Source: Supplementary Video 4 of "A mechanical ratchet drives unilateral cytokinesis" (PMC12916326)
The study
The very large first cells of the zebrafish embryo sit on yolk and divide with an open-ended contractile actin band rather than a closed ring. The authors use laser cutting, drugs and measurements of cytoplasm mechanics to ask how such a band works.

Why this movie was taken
To perturb microtubules at a chosen moment of division. The embryo was given SbTubA4P, an inhibitor of microtubule polymerization that is inactive until lit with 405 nm light; in these experiments it was activated about 5 min after the actin band began to form. Left panel: microtubules (probably DCX-GFP). Right panel: actin (probably utrophin-mCherry); the markers are named for a similar figure, not for this movie. Both are greyscale z-projections of the same embryo, seen from the top. The clock is in minutes, apparently from -8 (faint under the title card) to 34; its zero is not defined in the text. Scale bars 50 µm.

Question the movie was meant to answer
What do the microtubules, the actin and the dividing cell do before and after the inhibitor is switched on?

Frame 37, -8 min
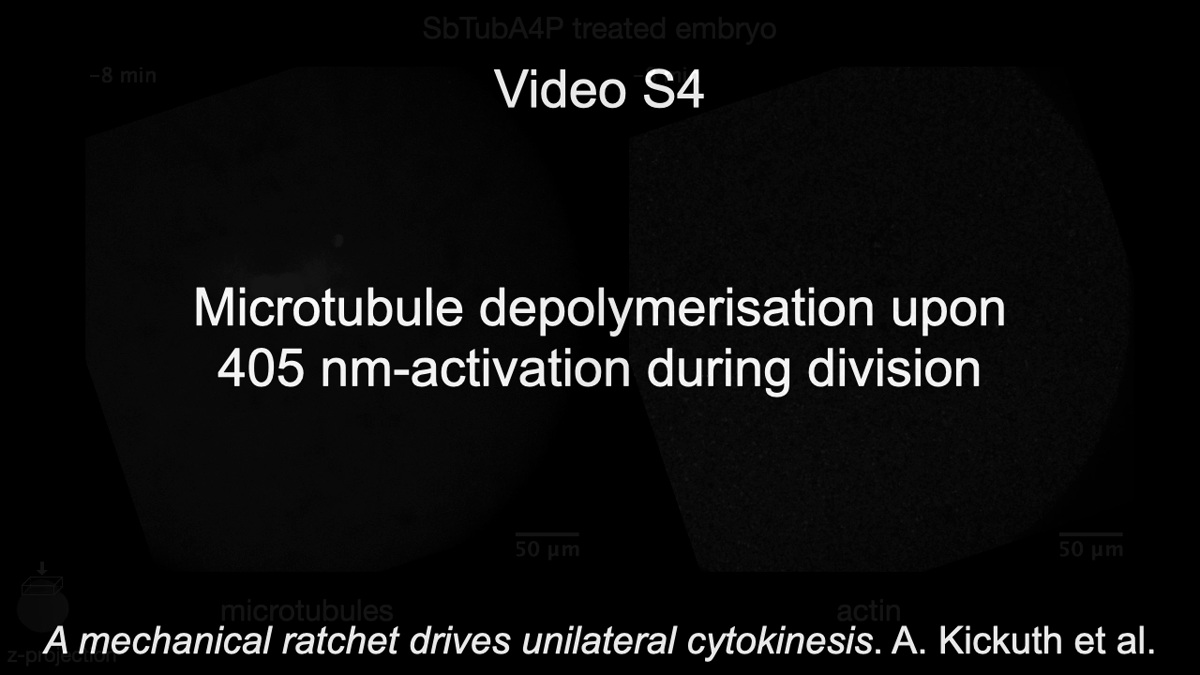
This is a zebrafish blastodisc, a cap of cytoplasm sitting on yolk, viewed from above. Its first cells are so large that a closed ring cannot encircle them, so the cell builds an actin band across its surface whose ends stay open, and myosin-driven contraction draws the furrow down toward the yolk.

In such embryos, the mitotic spindle separates the chromosomes, then huge microtubule asters grow out from the two poles. Where they meet, they help position the cleavage plane and deliver signals that switch on RhoA, and thereby actin assembly and myosin activity, at the cortex. Asters also fill the cytoplasm and can stiffen it, which might give the band something to anchor to. Releasing active SbTubA4P once the band exists should separate a continuing need for microtubules from their earlier role in placing it.

At -8 min the drug should still be inactive. The microtubule reporter shows only a weak patch and a small spot in the interior, possibly a spindle or young aster, although the dimming under the title card prevents a firm call. Actin shows no discernible band, only faint, even signal, so the cell is probably still before furrow assembly, with the cleavage plane not yet marked at its cortex.

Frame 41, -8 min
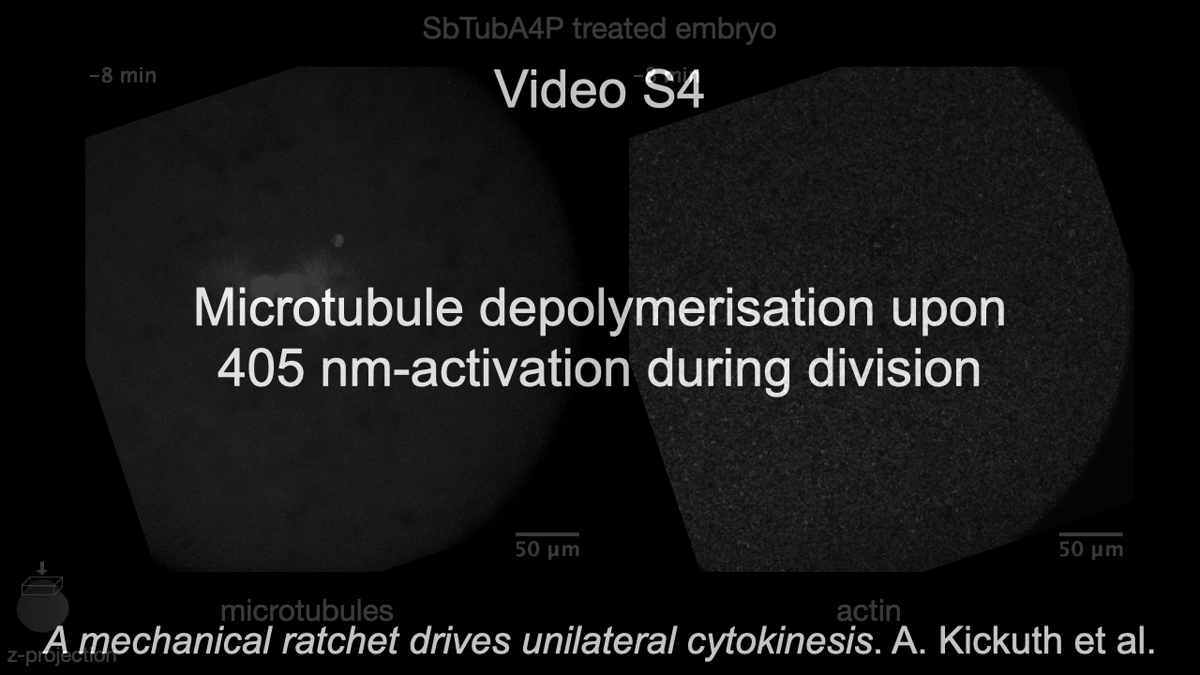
The cell has not moved on: the clock still reads -8 min, and both reporters brighten only because the title card is fading, so this is no microtubule growth or actin recruitment.

The clearer view does sharpen the earlier reading. The microtubule reporter now resolves two rounded lobes side by side, with fuzzy arrays fanning out beyond each end. This is most likely a bipolar spindle, its two halves separated by the chromosomes and small asters at its poles, although paired nuclei between asters cannot be excluded while text covers part of it. The separate small spot is probably not an aster, since no microtubules radiate from it; a polar body is one guess.

If this is a spindle, the cleavage plane should form between the lobes, across their shared axis. Actin remains evenly speckled there, with no band, consistent with a cell still in mitosis whose asters have yet to expand and signal to the cortex.

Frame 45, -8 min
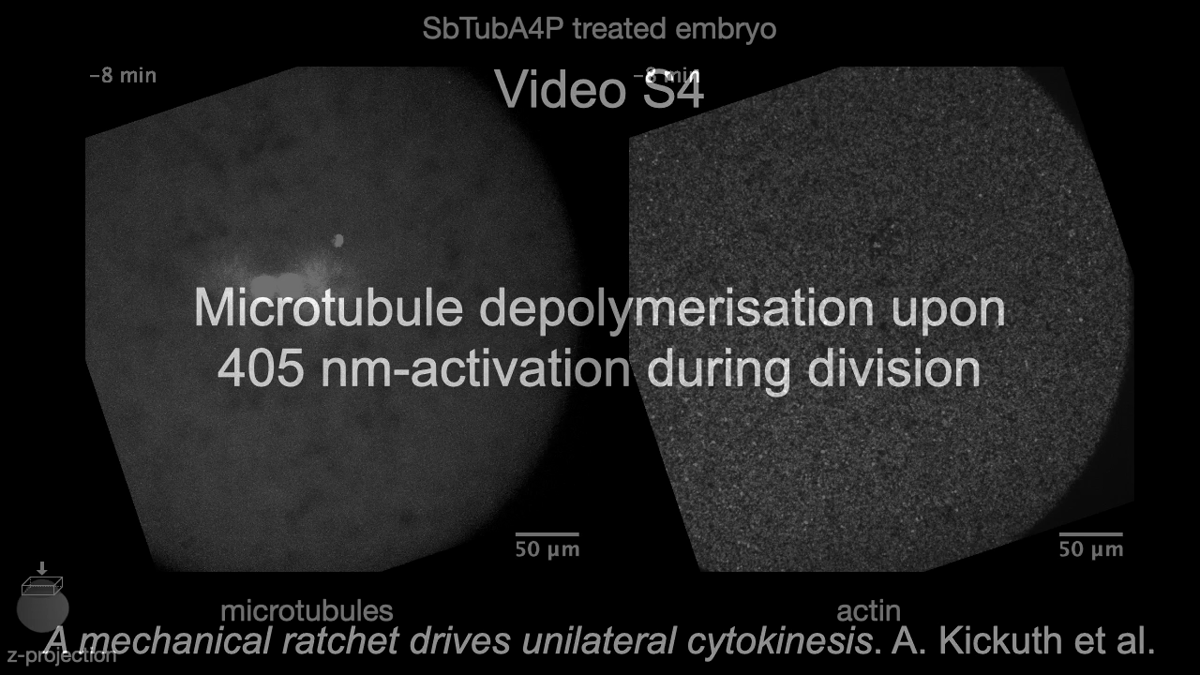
The cell is still at the same moment, -8 min; the title card continues to fade, so neither cytoskeleton has changed and the drug has not been tested yet.

The clearer view adds scale. The two lobes together span roughly 40 µm and the whole array about 100 µm, while the visible part of the blastodisc is several times wider. If this is a spindle, it therefore cannot touch the cortex at the cell's sides. In other large embryos, asters bridge that distance by growing after anaphase onset, and the short fans beyond the lobes look like asters before that growth. The lobes look smooth, without resolved fibres, so paired nuclei remain possible.

The separate small spot coincides with a slight dark patch in the otherwise even actin speckle, suggesting a body at or near the surface. That fits a polar body but does not prove it.

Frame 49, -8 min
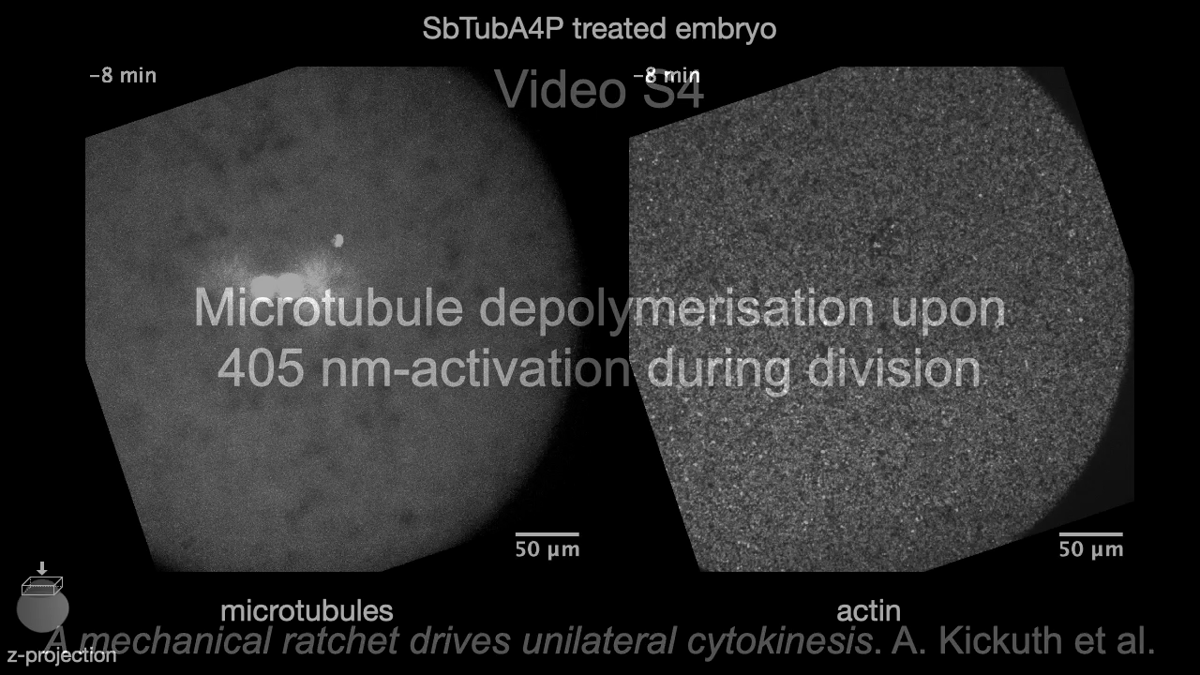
The cell is still at -8 min, with no sign of microtubule growth or actin recruitment; both signals rise together across the whole cap only because the title card is fading. The inhibitor's effect is therefore still untested.

The sharper view shows two round, touching, evenly filled lobes, without the taper or the fibres expected of a spindle. That shape cannot be taken at face value, because the lobes are so bright that overexposure would round them and hide any fibres. A dense spindle, its halves already on either side of the chromosomes or of a young midzone, still fits best, since a fan of microtubules leaves each outer end where a pole should be. Paired nuclei, perhaps egg and sperm pronuclei with reporter pooled inside them, remain a weaker alternative.

Either way, the cleavage plane would be expected between the two fans, and actin there is as evenly speckled as elsewhere.

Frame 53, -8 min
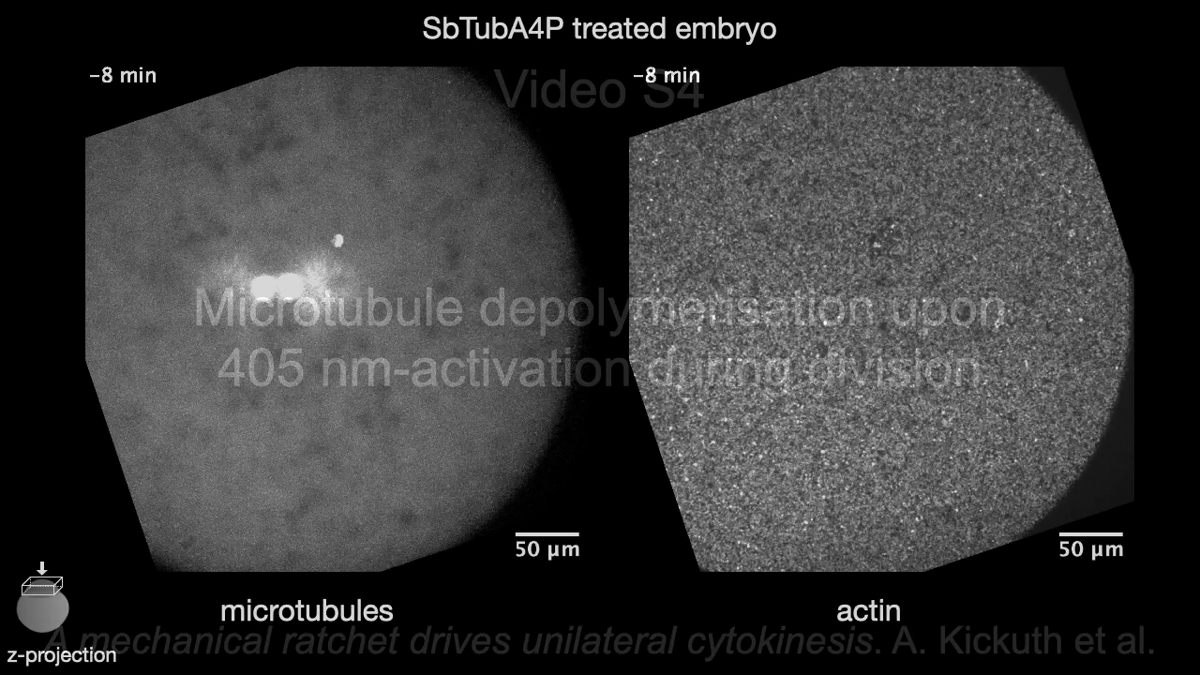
The embryo is still held at -8 min, and the brightening of both reporters is again just the title card fading, so there is no microtubule growth, actin recruitment or drug response to report.

The clearer view shows that the two asters, if that is what the fans are, look unequal: the one nearer the small spot is denser, with visible radiating fibres, while its partner is fainter and more diffuse. The asters might differ in microtubule number, but the weaker one may simply lie deeper in the cytoplasm. The two lobes between them are each about 20 µm across and too bright to show inner structure.

Beyond the asters, the reporter fills the cap as an even haze, probably unbound protein, broken by darker patches that may be yolk granules or other inclusions excluding it. No array is seen reaching the cell margin, so the cytoplasm does not yet appear organised by large asters.

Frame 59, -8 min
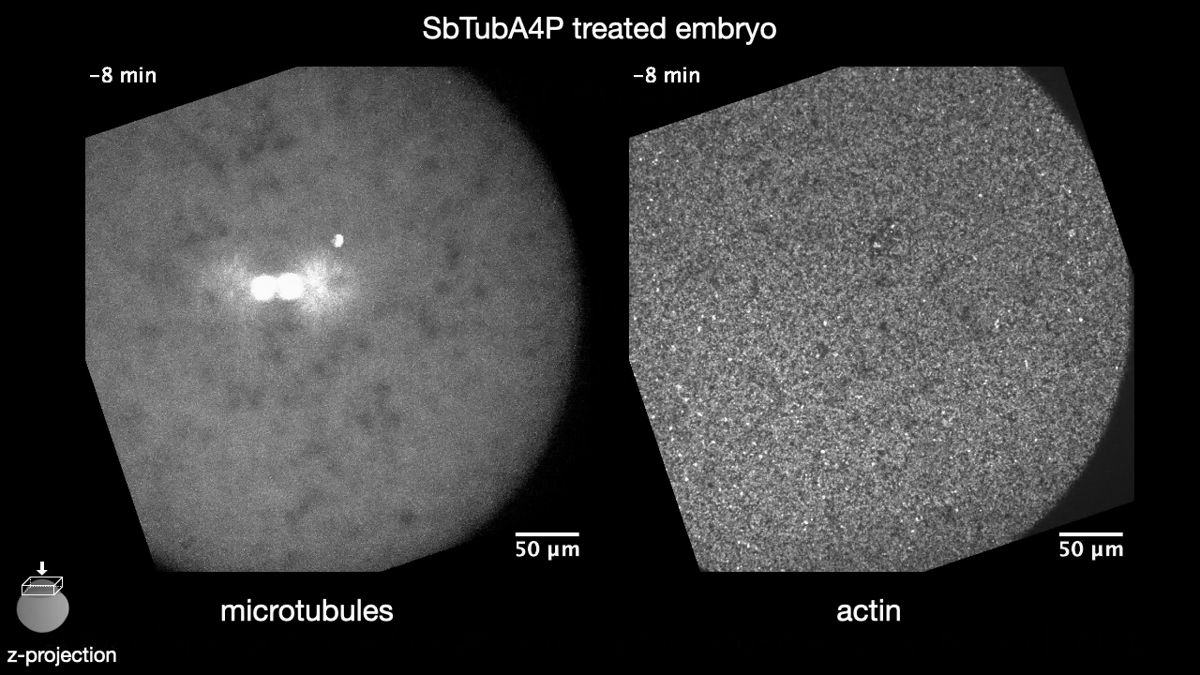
The embryo has not moved on from -8 min. The title card is now gone, so this is a clear view of the cell before the drug is switched on: a compact central microtubule array, even actin speckle and no band.

One point favours a spindle over paired nuclei. Intact nuclei normally exclude tubulin, so lobes this bright would need the reporter protein itself to enter and concentrate there, whereas a dense spindle or midzone would recruit it directly. Their behaviour can settle it: nuclei should lose their outlines and release the reporter at envelope breakdown, whereas spindle halves should part along their own axis.

The denser aster's visible fringe still lies roughly 170 µm from the nearest visible cell margin. In frog egg extract, asters expand at about 22 µm/min (PMC5207775), so crossing that gap would take several minutes at a similar speed.

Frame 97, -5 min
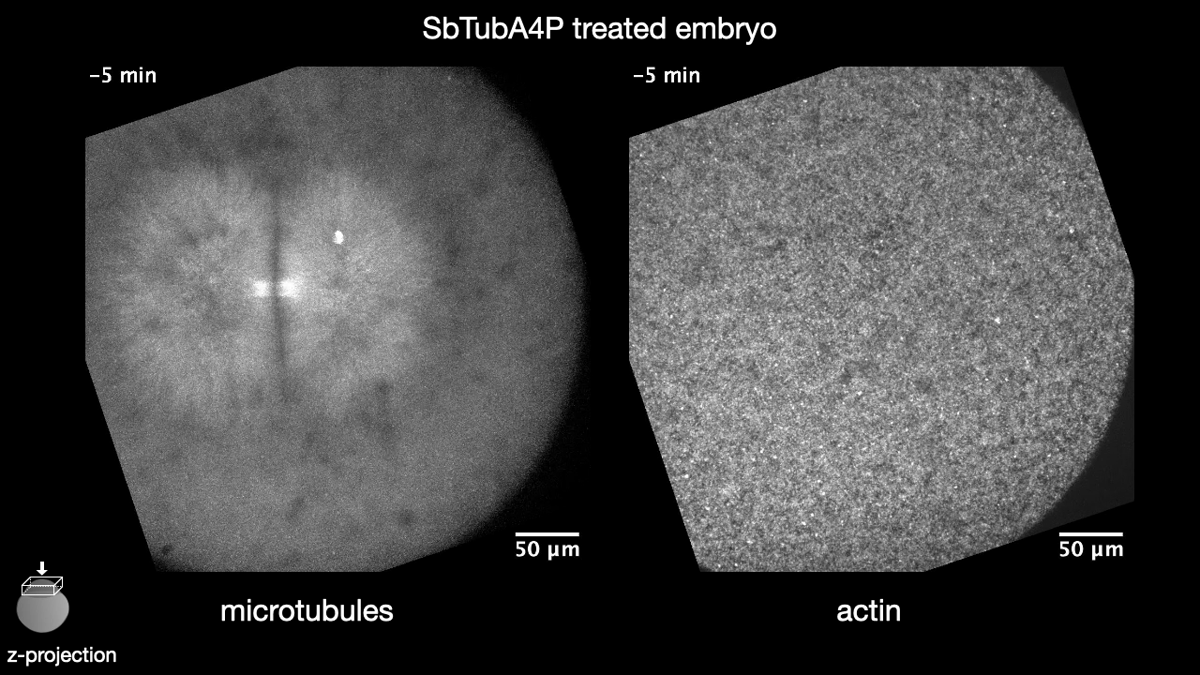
The embryo has entered the aster-growth phase of division, its asters swelling to define a cleavage plane before any actin band appears. Together they widen from about 110 to 250 µm; the outer front advances at a steady 20–25 µm/min, close to the 22 µm/min measured in frog egg extract (PMC5207775). In that extract, new nucleation inside the aster sustains such growth, and the same may hold here. The initially weaker aster catches up.

A microtubule-poor seam appears between the lobes within the first minute and lengthens to about 180 µm where the asters meet. In frog eggs, Aurora B, PRC1 and Kif4A stop microtubules crossing this zone and recruit furrow signals.

The lobes part along their axis, then shrink and dim, leaving a thin bridge across the seam. They stay beside it while the asters expand, so they are most likely halves of an anaphase central spindle, not nuclei. Dark spots inside the asters may hold chromosomes.

Actin remains evenly speckled over the seam; the cortex as a whole brightens slightly, but no furrow is marked yet.

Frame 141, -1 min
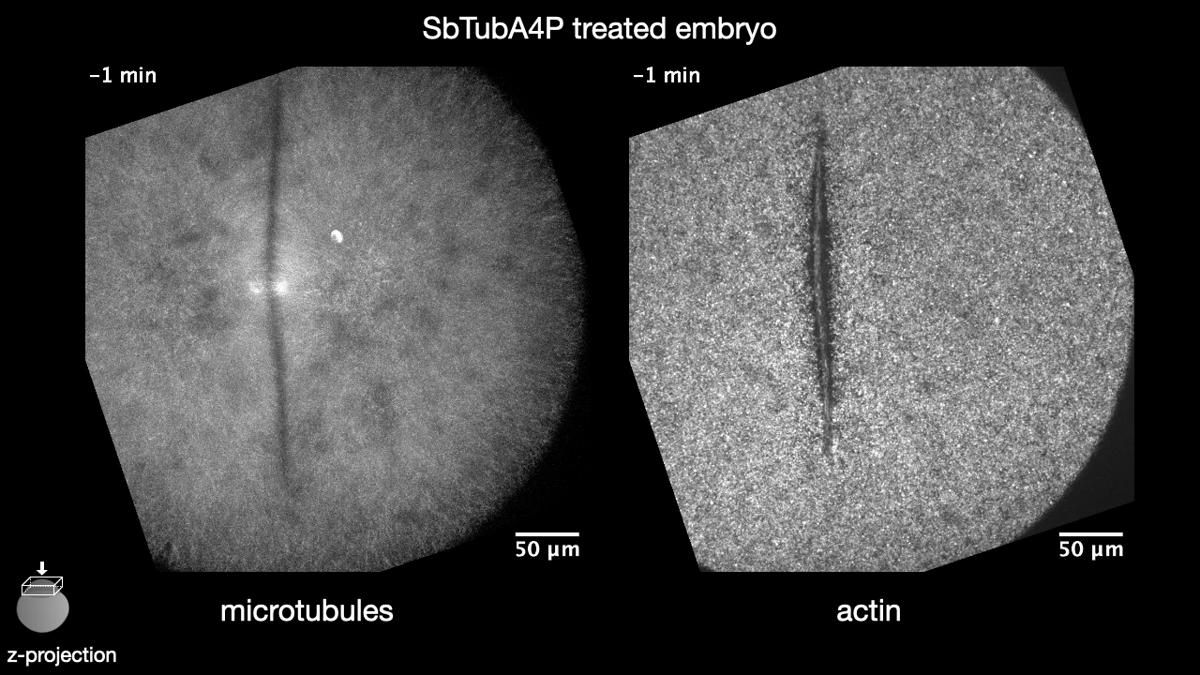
The cortex has now answered the asters: an actin structure assembles along the seam where they meet. It becomes clear at about -4 min as a narrow stripe cleared of actin speckle, then lengthens from both ends to roughly 265 µm by -1 min, while a thin actin line brightens along its middle. The seam appeared first and still extends beyond the stripe, which fits a furrow signal, probably RhoA activation by seam-bound regulators, spreading outward. Clearing could reflect flow of cortical actin into the line or remodelling of speckles, although early infolding could also darken it. Meanwhile actin over the rest of the cortex has risen by about a quarter since -8 min, as if the whole surface reassembles actin on leaving mitosis.

The asters keep expanding at about 20 µm/min. Sparse radial fibres run some 40 µm ahead of the dense front and reach the cell margin by about -2 min. The paired midzone lobes keep shrinking, supporting a dismantling central spindle.

Microtubules remain dense, so the inhibitor shows no effect yet. With the band starting near -4 min, clock zero probably marks activation.

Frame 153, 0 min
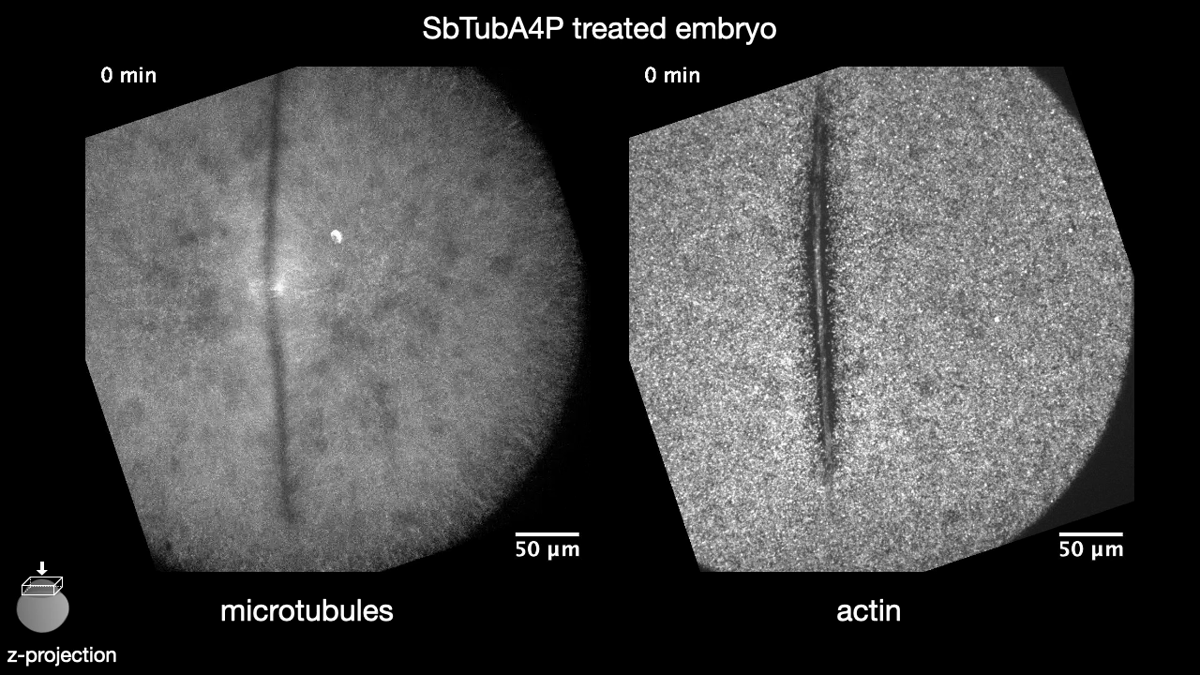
The band is still assembling outward, following the seam between the asters. The actin-cleared stripe lengthens at both ends, from about 270 to 320 µm in roughly a minute, or some 25 µm/min per end. At the one seam end in view, the microtubule gap advances about as far and stays roughly 20–45 µm ahead of actin. That lead supports the seam passing a signal to the cortex, probably RhoA activation, with about a minute's delay before actin responds.

Behind the tips, the middle line becomes brighter and more continuous, strongest in the older central part. Filaments are probably accumulating and bundling there, although infolding could also concentrate the signal. The stripe widens slightly, with spiky actin edges.

The midzone lobes dwindle to one small spot, continuing the dismantling of the central spindle. Fibres still reach the margin and the seam is sharp. Away from the midzone the microtubule reporter keeps its brightness, so the asters are intact as the baseline for the drug.

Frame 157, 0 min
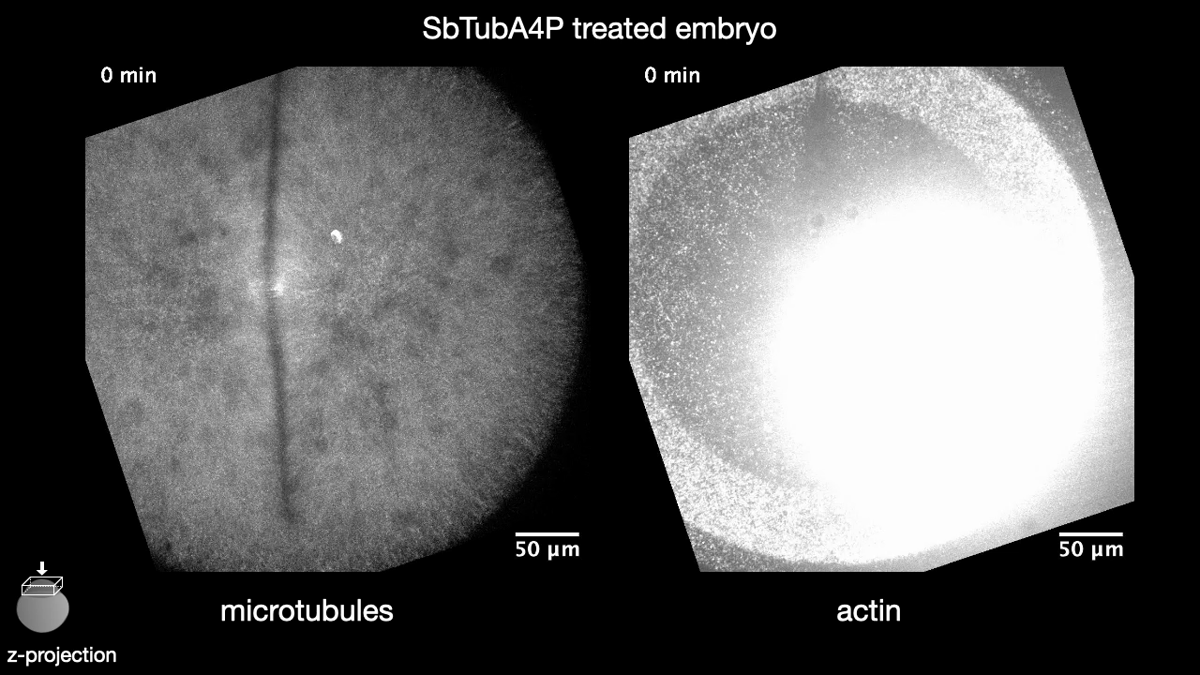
This is the moment the inhibitor is switched on. Light floods the actin view and hides most of the band, almost certainly the 405 nm pulse or fluorescence it excites, so this is not a burst of actin. The band began near -4 min, so zero fits the planned activation about 5 min after onset and supports my earlier reading of the clock.

The 405 nm light flips SbTubA4P, a relative of combretastatin A4, into the shape that binds tubulin and blocks polymerization (PMC11892682), probably at the colchicine site. Dynamic microtubules should then shrink without regrowing, probably within minutes.

The asters cannot show a response yet: the microtubule view is unchanged from the last pre-pulse image, with fibres at the margin, a sharp seam and the midzone remnant. Together with the actin just beforehand, its middle line continuous and its ends still open, this gives the baseline for asking whether the band can keep lengthening and contracting without microtubules.

